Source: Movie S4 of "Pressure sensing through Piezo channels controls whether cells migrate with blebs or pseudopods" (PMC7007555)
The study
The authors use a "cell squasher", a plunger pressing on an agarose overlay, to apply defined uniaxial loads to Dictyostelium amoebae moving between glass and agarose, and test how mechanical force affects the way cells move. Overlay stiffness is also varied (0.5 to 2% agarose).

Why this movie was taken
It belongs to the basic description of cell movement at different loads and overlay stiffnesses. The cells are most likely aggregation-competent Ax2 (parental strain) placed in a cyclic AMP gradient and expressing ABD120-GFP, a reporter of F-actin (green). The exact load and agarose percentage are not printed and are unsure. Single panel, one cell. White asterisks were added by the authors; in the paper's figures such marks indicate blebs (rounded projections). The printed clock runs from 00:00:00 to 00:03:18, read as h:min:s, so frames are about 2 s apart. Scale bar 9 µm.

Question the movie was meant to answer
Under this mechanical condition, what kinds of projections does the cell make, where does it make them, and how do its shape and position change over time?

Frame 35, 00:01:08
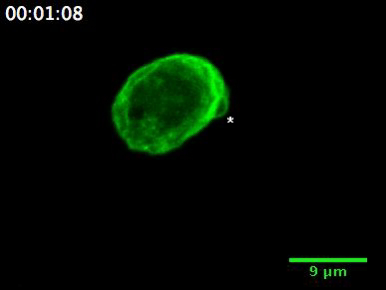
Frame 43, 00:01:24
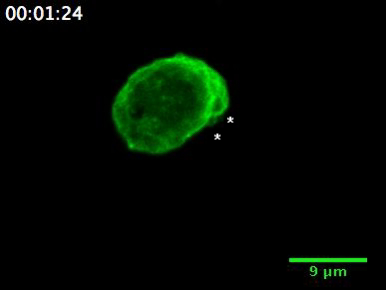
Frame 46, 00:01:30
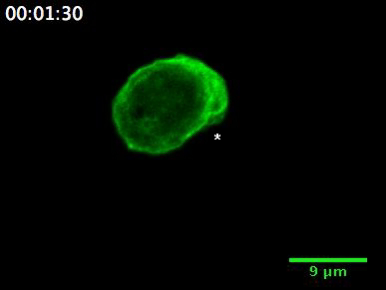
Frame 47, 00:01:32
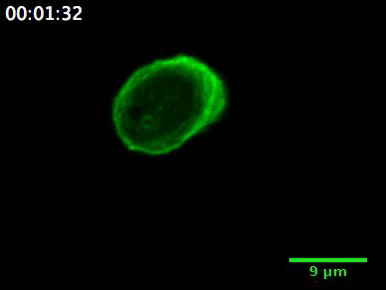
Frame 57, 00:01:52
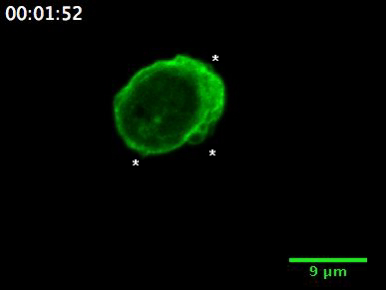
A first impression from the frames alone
Blebs open one after another in the same direction, like a slow lateral wave of cortex failure. Seen: new blebs open at about 01:00, 01:20, 01:34, 01:48 and 02:04-02:06. Each lies about 1-2 µm further along the edge in the same rotational sense. Rough positions from the close-ups give about 5-6 µm in about 65 s, a fairly even pace of about 5 µm/min. Small bulges form elsewhere too, including one at 01:52 on the other side of the ring, so the order is not perfect. The notes treat this as local weakness beside new cortex. A steady direction and pace would suggest something more: a travelling weakness or contractile signal, such as a Ras/actin wave, a myosin pulse, or one-way tearing of membrane linkers. Established: laterally travelling actin waves occur in Dictyostelium, and concave edges favour blebs. Inference: each bleb makes the next notch, and the thick band on one side could bias the direction. With only five events, chance order remains possible.

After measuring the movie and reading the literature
Five blebs follow fresh notches along one side
In one squashed amoeba five membrane bulges opened one after another along one side, each of the last four in an inward notch that had deepened after the bulge before it, but this did not hold as a rule for the cell's other bulges, and no travelling signal was seen.

The cell is squashed at 1600 Pa under 0.5% agarose, and the authors say it blebs all around. The first reader saw blebs opening in turn along one flank and proposed a travelling wave of cortex weakness.

The sequence exists: five bulges at 2, 24, 42, 52 and 66 degrees in frames 32, 41, 48, 55 and 64, well above edge noise. The wave reading does not hold up. The pace falls from 9 to 4 µm/min, two more events in the sector go backwards, and later events remove the trend. Shuffling gives as long a chain in 9.5% of trials, and random-side growth in 12%. F-actin at the edge gives no warning. No other signal was imaged, so a hidden one is not excluded.

The reader's own refutation test was curvature. In all four transitions of the run (three at the lightest smoothing) the next bleb opened within 0.6 µm of the deepest notch of the whole outline, and those notches deepened after the preceding bleb. Because the run was picked for its adjacency, I compared each site with others equally near the previous bleb; the real ones were still more concave (P=0.001-0.004).

The same test limits the claim. Outside the run none of 14 events opened at the deepest notch, as chance would give. When a bleb was followed by a close neighbour, the neighbour took the more concave flank in only 3 of 9 cases, and flanks deepened on both sides of blebs (13 and 10 of 16). So notch geometry fits this run but does not predict direction elsewhere in this cell. A milder preference for concave edge does hold outside the run (14 events, p=0.005 or better); the cruder test in two moving cells did not find it. Several notches persisted without blebbing.

None of three other movies shows a steady one-way run, and no second 1600 Pa cell was opened. The source paper's Figs 1 and 2 count blebs, including side-by-side ones, without ordering them; Figs 4-7 were not opened as images.

Preference for concave edge in round, confined Dictyostelium is published (PMC5532237). What is left is a single run in which blebs followed fresh notches. That is seen; that the notches caused the next blebs is inferred, and chance order remains a serious rival at about one in four.

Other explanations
1. Chance order in a window picked by eye, among blebs that mildly prefer concave edge: 9.5% and 12% under two nulls, and the flank rule fails elsewhere (3 of 9). About 25%; it explains the direction well but not the notch match in (i).
2. Travelling Ras/actin, myosin or calcium signal: speed halves along the run, and edge ABD120-GFP beforehand is unremarkable (18 events, mean percentile 59, p=0.15). Only F-actin was imaged, so not excluded. About 6%.
3. One-way linker tearing or a locally weak cortex: events are discrete with 14-18 s gaps, against continuous tearing, but pre-existing weakness along this flank is untested as talin was not imaged. About 4%.
4. Focus jump or drift: brief and whole-edge, while bulges persist and are local. Rejected except for the onset of bleb 3.

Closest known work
PMC5532237 (opened, read to about two thirds) is nearest. Same: Dictyostelium blebs prefer concave edge, and geometry alone ranks bleb sites well, best in rounded cells under resistance (160 blebs/8 cells at 2% agarose, 101/13 at 0.7%). It cites Tyson et al. for pseudopods making concave flanks that then bleb; Tyson was not found in the open collection and not read. What is left: one bleb making the notch for the next, 4 transitions in one cell under plunger load; in the parts read it does not test bleb-to-bleb chains.
PMC9037949 (passages opened): says the link between negative curvature and gap sites is unclear, and ties gaps to myosin clusters and membrane energy.
PMC5051935 (keyword passages): confined blebbing; no chain found.
PMC5762918 (abstract only): shape-mediated cortical waves in immune cells, not blebs.
Searches for travelling or successive blebs gave nothing closer; classical circus-movement papers were not reached.

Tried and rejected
Even pace: speed halves. Cell-wide handedness: a later group goes the other way. Change in edge actin ahead of the blebs: none. One-way run in sm02 or sm03: not seen. Deepest notch as a general predictor: 0 of 14 outside the run. More concave flank as a general direction rule: 3 of 9. Notch making as special to the free side: over 16 events the flank deepened ahead in 13 and behind in 10, so notches form on both sides. Area detector: concave preference for 7 large main-movie events (p=0.047), none in moving cells. One script failed with an index error and was rerun.

